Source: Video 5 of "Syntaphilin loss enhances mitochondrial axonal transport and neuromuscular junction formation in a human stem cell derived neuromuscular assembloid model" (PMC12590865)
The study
The authors fuse spinal cord organoids, made from human embryonic stem cells (line RC17), with spheroids of human primary skeletal muscle cells. They use these assembloids to study neuromuscular junctions in vitro, and how mitochondrial transport in motor neuron axons bears on them.

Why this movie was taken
It is part of the basic description of the wild-type assembloid, as a test of function. Curare, an inhibitor of the muscle's acetylcholine receptors, is used. The view is a single panel that looks like plain transmitted light, with no fluorescent marker mentioned. Labels mark the skeletal muscle spheroid (SkMS, inside the drawn white outline) and spinal cord organoid (SCO) at two places around it. The age of the assembloid, curare dose, moment of addition, frame interval and scale are not given. It is also not stated whether the film includes a period before curare.

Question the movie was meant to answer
Does the muscle region move without being stimulated, and does curare make any difference to its movement?

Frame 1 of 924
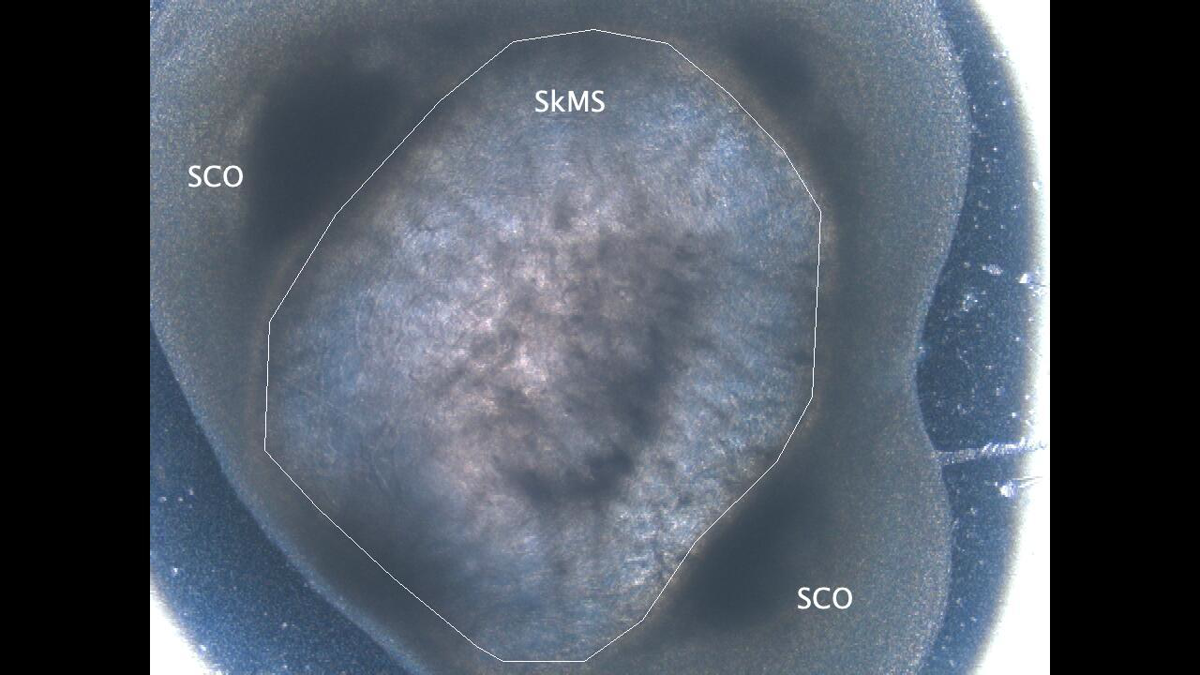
This assembloid joins a spheroid of human primary skeletal muscle to spinal cord organoid tissue, which almost encircles it here as smooth, rounded lobes, densest and most light-blocking where they abut the muscle. In a working neuromuscular unit, motor neurons in the spinal cord tissue extend axons into the muscle and release acetylcholine onto myotubes. The acetylcholine opens nicotinic receptors, the membrane depolarises, calcium leaves the sarcoplasmic reticulum, and actin and myosin shorten the cell. Curare blocks those receptors, largely by competing with acetylcholine, so it should silence twitches driven by neurons but spare any that myotubes generate themselves. Human primary myotubes grown without nerve typically do not contract on their own, and begin to once spinal cord tissue innervates them (PMC7909653). Curare therefore tests whether any movement depends on cholinergic transmission.

In this frame the two tissues are closely apposed, giving axons a short route into muscle, although neither axons nor synapses can be resolved without a label. The muscle has a coarse, streaky texture, with fine striations near parts of its border that are probably bundles of elongated myotubes. Its darker centre is probably thicker or denser tissue; dying cells in a poorly supplied core are another possibility. One still cannot show whether the muscle is contracting, or whether curare is already present.

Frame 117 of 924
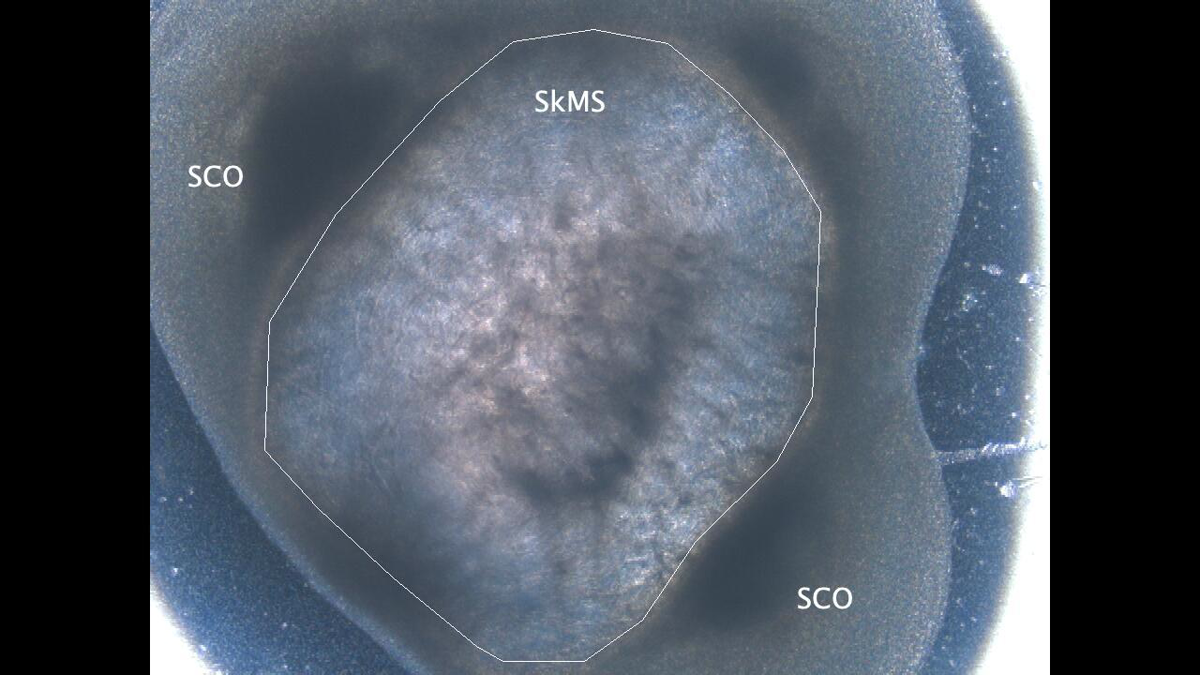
The muscle is twitching, in small, brief, local contractions with no visible shortening of the whole spheroid. Most of the movement lies in the flank between the dark core and the smooth, unlobed spinal cord rim. Tissue next to the core jerks about five times and returns, each time within roughly four to six frames, and the fine streaks near the border shift about six times, mostly at other moments. The last view catches the core-side tissue mid-twitch. A small patch in the opposite flank also flickers faintly. The core and spinal cord tissue hold their places, which argues against drift or a whole-field focus change.

Repeated fast movement with recovery fits myotubes shortening and relaxing, tugging their neighbours and tilting fibres in and out of focus. Passive settling would run one way and does not fit. The different timing near the core and near the border suggests at least two groups of myotubes that are excited separately, as separate motor units would be.

Motor axons or the myotubes' own excitability could drive the twitches. The curare status is still unknown, so nothing here separates the two.

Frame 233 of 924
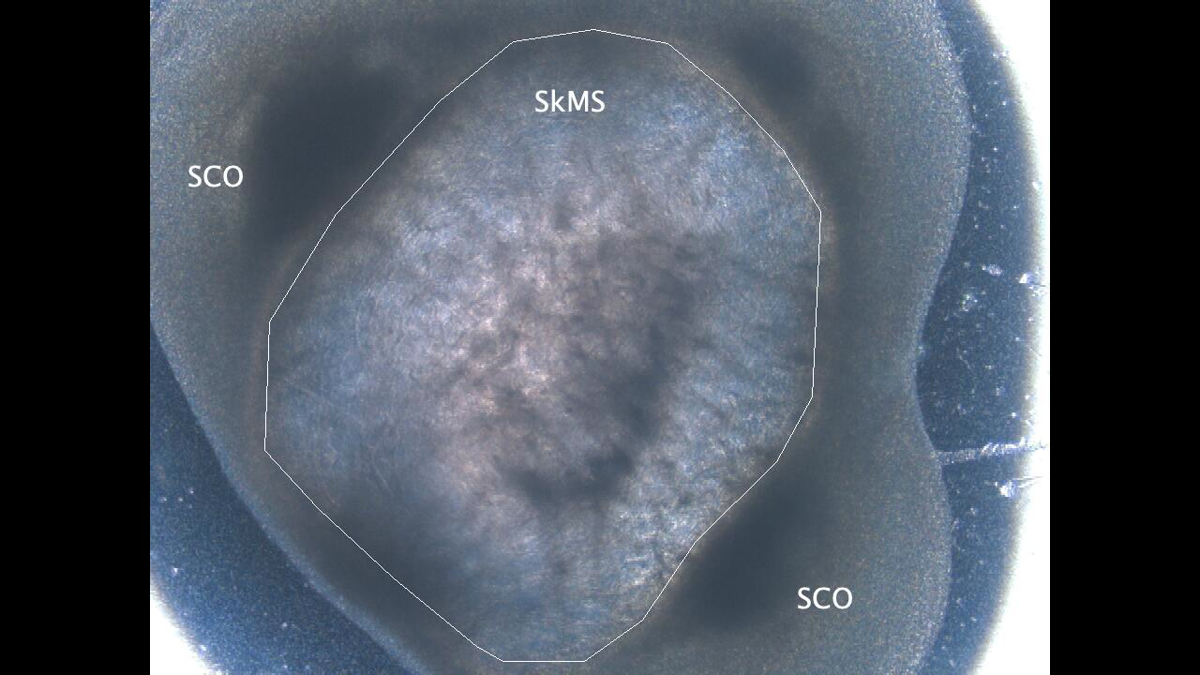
The muscle goes on twitching without applied stimulation, in the same flank and with the same brief, reversible jerks. Tissue beside the dark core pulls and recovers about eight times in this interval, and the streaks near the border about seven times, each event lasting only a few frames. The interval both begins and ends during a core-side twitch, which is why the mottling there looks alike at its two ends. The small patch in the opposite flank also flickers several times, while the bulk of the core and the spinal cord tissue stay put and equally sharp.

The core-side tissue returns to nearly the same pattern at each twitch. The same myotubes are therefore probably contracting again and again against the same elastic attachments, rather than cells migrating or rearranging. The intervals between events are irregular, more like intermittent nerve firing or sporadic membrane excitation than a steady pacemaker.

The strongest movement is confined to one flank, so probably only some myotubes are active, or the others pull against stiffer, denser tissue. Motor axon input and the myotubes' own activity both remain possible, and no change here can be tied to curare.

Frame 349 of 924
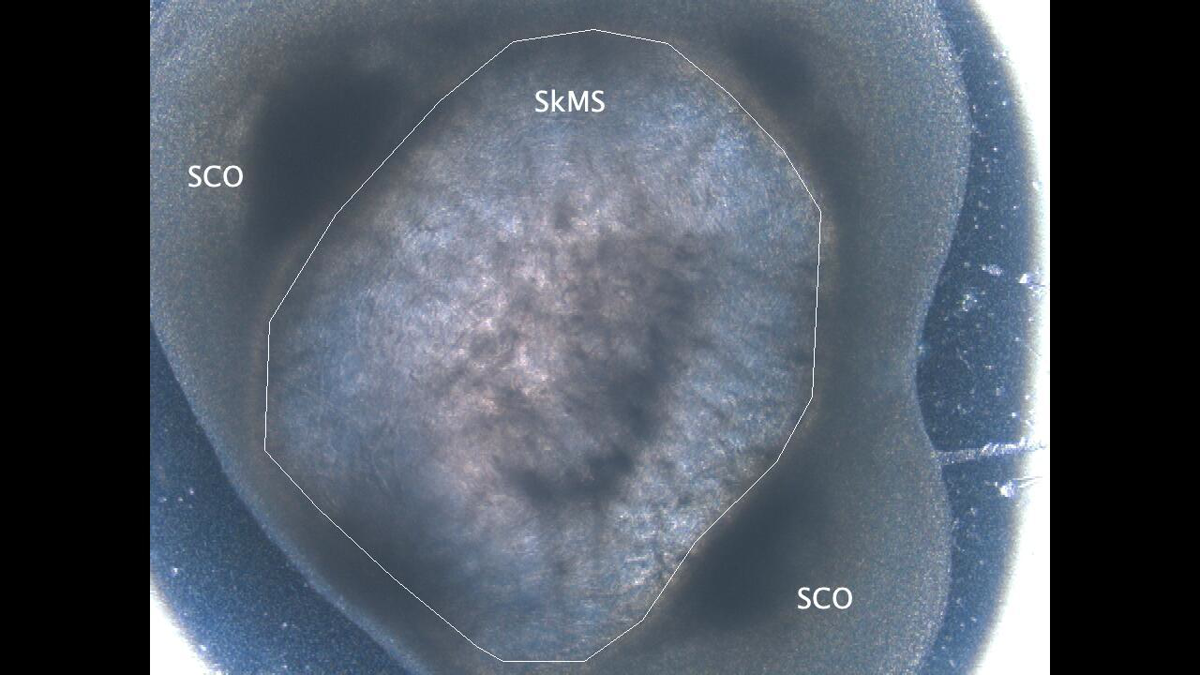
The muscle keeps twitching at a similar pace, with no sign of fatigue or of a held contraction. Tissue beside the core jerks about eight times and the border streaks about ten times, each returning to rest within a few frames. The latest core-side twitch is just under way as the interval ends. The streaks near the border fade as deeper lines sharpen because fibres move briefly in depth, not because the flank has settled into a new arrangement.

Core-side and border twitches still occur mostly apart, so these groups of myotubes are probably excited separately. The small patch in the opposite flank flickers several times too, so activity is not strictly limited to one side. The bulk of the core and the spinal cord lobes do not move, and any force stays local.

The activity has persisted through the whole film so far, which makes it a stable, spontaneous behaviour of this assembloid. No clear loss or gain of movement marks an effect of curare, and what drives the myotubes is still open.

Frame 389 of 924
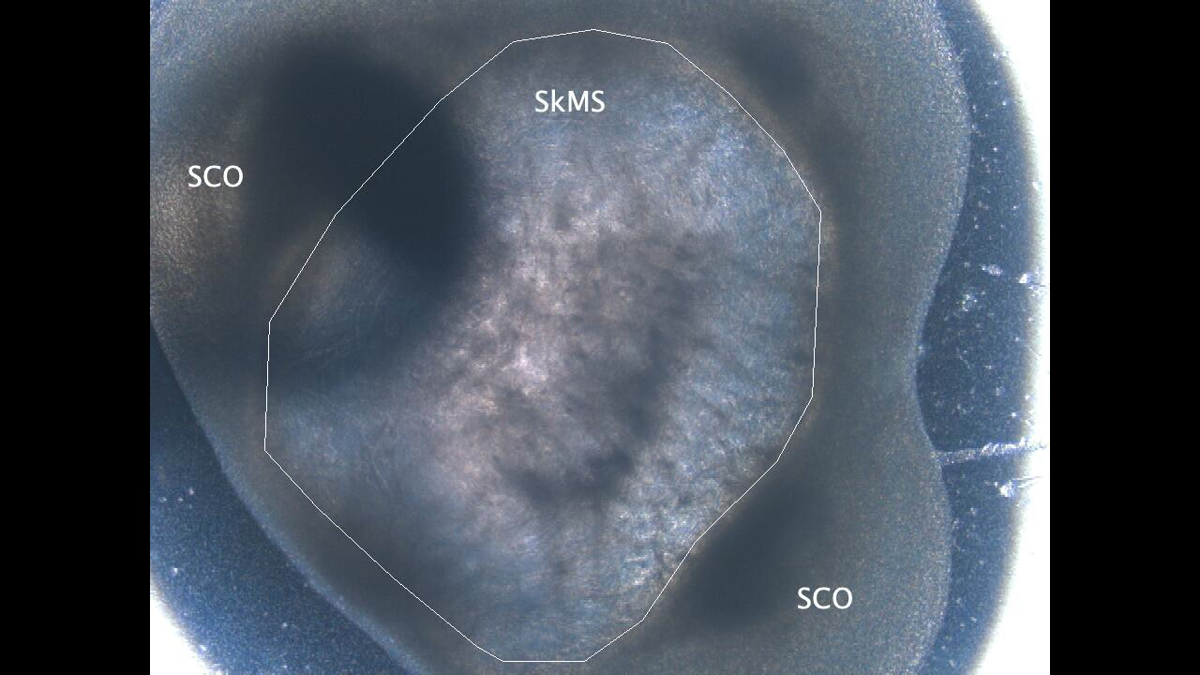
The assembloid is probably about to receive curare, and its muscle is still twitching as the handling starts. In the first part of the interval the tissue beside the core jerks at least twice and the border streaks shift a few times, as before. A broad, out-of-focus shadow then touches the edge of the spinal cord tissue, pulls back and returns. It stays over the spinal cord tissue until a late jump carries it, with a paler centre, over the active muscle flank. It is too fast and blurred to be tissue, and the core and spinal cord outline beneath hold their places, so this is most likely a pipette tip above the sample. Release of the drug itself cannot be seen.

If so, the twitching up to now was a spontaneous baseline before the drug, which the earlier notes could not place.

Curare would then have to diffuse into the tissue and occupy enough nicotinic receptors to block transmission, so deeper myotubes may be silenced later. The shadow now hides much of the active flank, and fluid flow could jostle the tissue, so any stillness or movement here says little about receptor block.

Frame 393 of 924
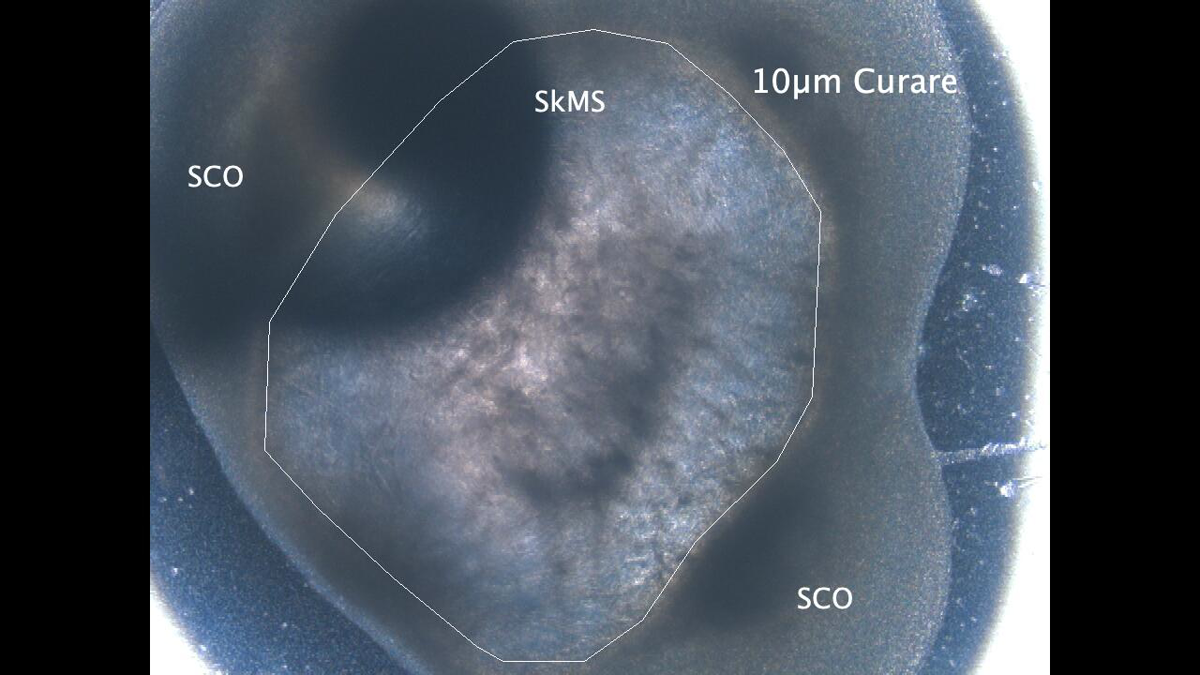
The assembloid is now being given curare, according to the on-screen label that appears with the pipette shadow, so the earlier flank twitching was most likely an untreated baseline. The label's "10µm" presumably means 10 micromolar. In mouse adult muscle receptors, tubocurarine blocks half of the acetylcholine response at about 2 micromolar (PMC6319706), and 10 micromolar curare stopped muscle contraction in another human neuromuscular culture (PMC10730704). The dose is therefore reasonable, though some human nerve-muscle co-cultures keep twitching under much more tubocurarine (PMC7909653).

The drug has probably not yet acted on most of the muscle. It must first mix through the medium, then diffuse past the surrounding spinal cord tissue and between packed myotubes, and only a few frames have passed. The shadow slides further across the active flank, hiding myotubes toward the core while uncovering fine streaks near the spinal cord rim, so the changing texture there is not evidence of contraction. The dark core and spinal cord lobes hold their places, so the fluid does not visibly push the assembloid.

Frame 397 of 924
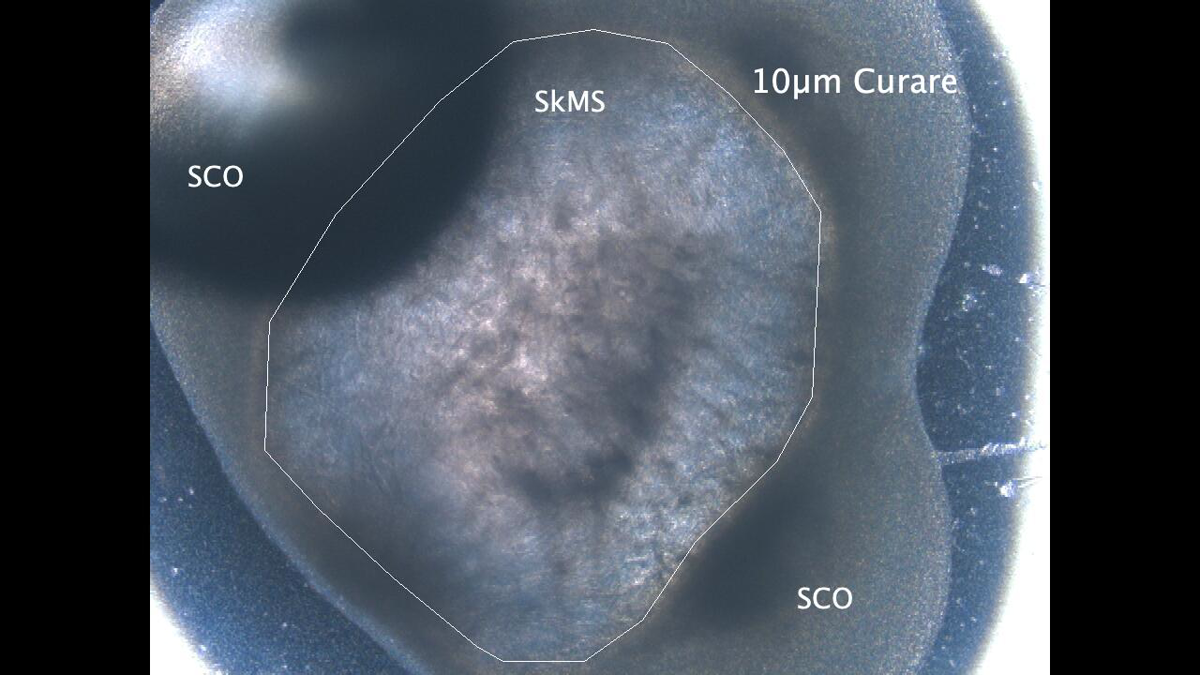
The active muscle flank may still be shifting in these first moments of curare exposure, so receptor block has probably not yet taken hold there. As the pipette shadow draws back from the muscle toward the neighbouring spinal cord tissue, the straight streaks near the muscle border weaken and curved lines and mottling show further in, resembling the changes before the drug. The retreating shadow also alters the lighting of that flank, and could produce some of this without any myotube shortening.

The dark core, the opposite flank and the spinal cord outline keep their places, so adding fluid has not visibly displaced the assembloid. If the flank is contracting, activity this early cannot show that it is independent of acetylcholine, because curare may still be mixing through the medium and diffusing inward. Later stillness or continued movement, once the flank is clear, would be more informative.

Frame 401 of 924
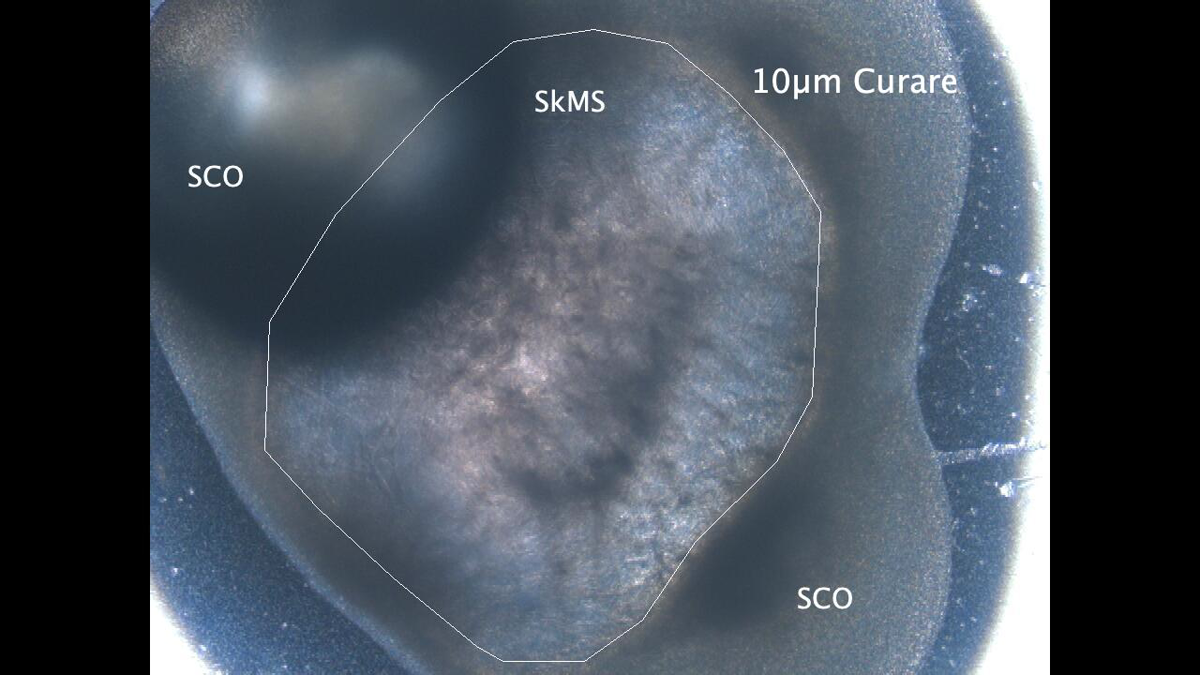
The muscle shows no contraction that can be separated from the drug addition, which is still under way. The pipette shadow, which had been drawing back, sweeps over the active flank again, mostly late in this short interval. As it does, the curved lines in the flank weaken and faint straight streaks near the spinal cord rim seem to return.

The same streaks showed when the shadow lay over the flank before and faded as it withdrew, so altered light passing the pipette could explain this. But these streaks also came and went every few frames before any pipette was present, as the border myotubes twitched, so continued contraction fits as well. The two cannot be told apart here.

The dark core, opposite flank and spinal cord outline hold their places, so the pipette does not visibly push the assembloid. Curare has probably had little time to reach deep receptors, and its effect remains unreadable until the flank is clear.

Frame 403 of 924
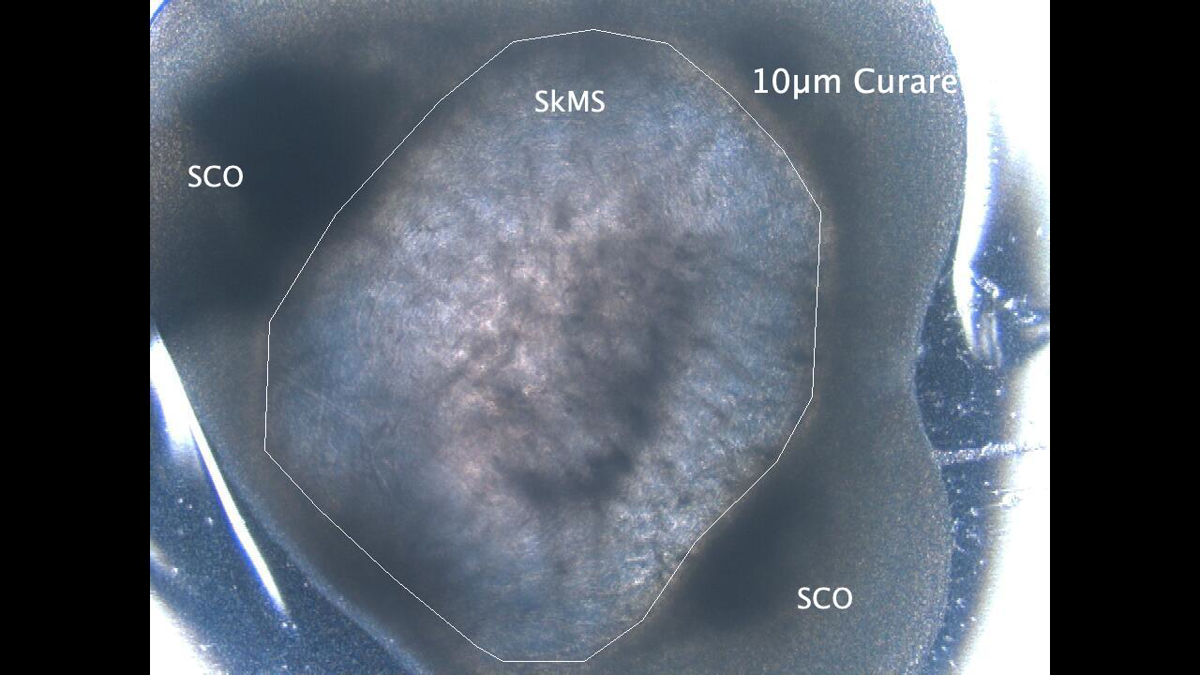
The muscle's active flank is clear again, and the assembloid is now probably sitting in medium to which curare has just been added. The pipette shadow has drawn back off the muscle and still darkens the neighbouring spinal cord tissue. Sharp bright bands have appeared in the medium along both outer sides of the spinal cord tissue. They are most likely a disturbed or raised liquid surface, consistent with fluid having been delivered.

The muscle's borders shift by only a pixel or two, less than half a percent of its width, so neither a strong contraction nor a large displacement by the fluid is evident. Fine straight streaks near the spinal cord rim remain visible without the shadow, so they are not a product of the pipette, although the altered surface also changes the light.

Curare probably still has to diffuse to the deeper receptors. The abrupt change within two frames could also be an edit, so the exposure time is uncertain. Two still views cannot show whether twitching has stopped.

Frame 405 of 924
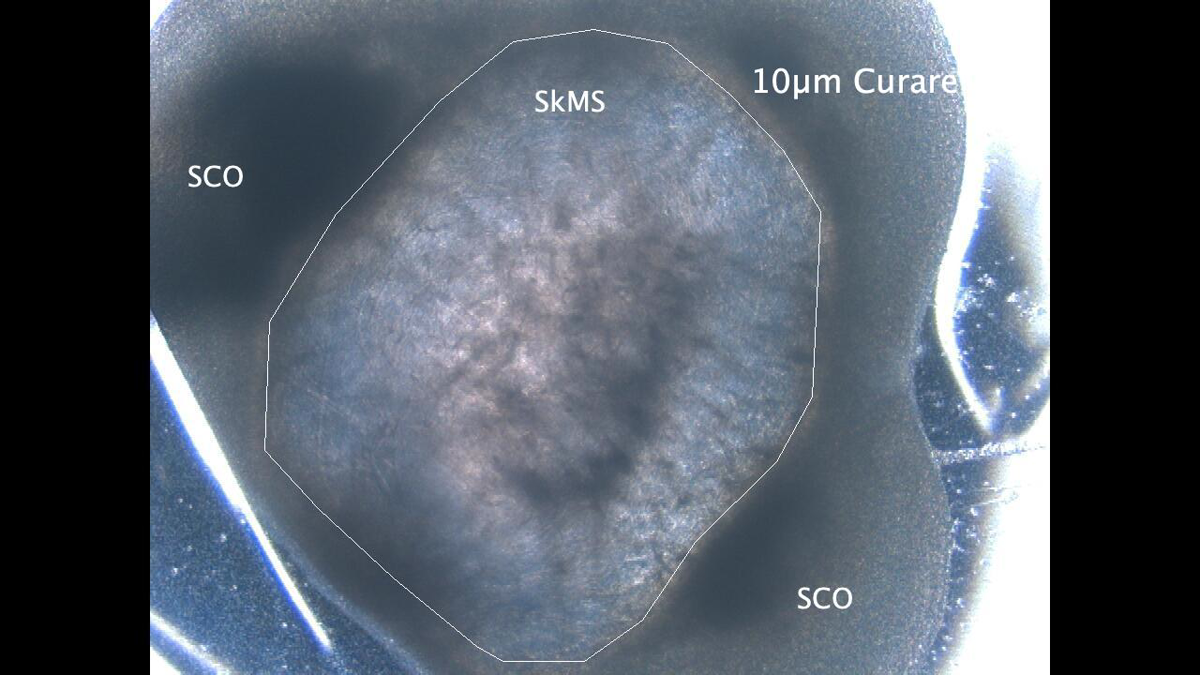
The medium around the assembloid is still moving after the curare addition, so the drug is probably still being mixed and carried to the tissue surface. The bright liquid edges shift on both sides within two frames: one lengthens along the smooth spinal cord rim, and the other bends into the notch between the spinal cord lobes. This continuing motion makes real fluid delivery more likely than the edit I allowed for, though it does not exclude one.

The muscle border, dark core and spinal cord lobes stay in place, so the flow does not visibly drag the assembloid and no large contraction appears. Fine streaks in the previously active flank look slightly softer, but the shifting liquid surface also bends the light there, so I would not call this a twitch.

Flow can bring curare to the outer cells quickly, but receptors among packed myotubes still depend on slower diffusion. So brief a stillness therefore says nothing yet about receptor block.

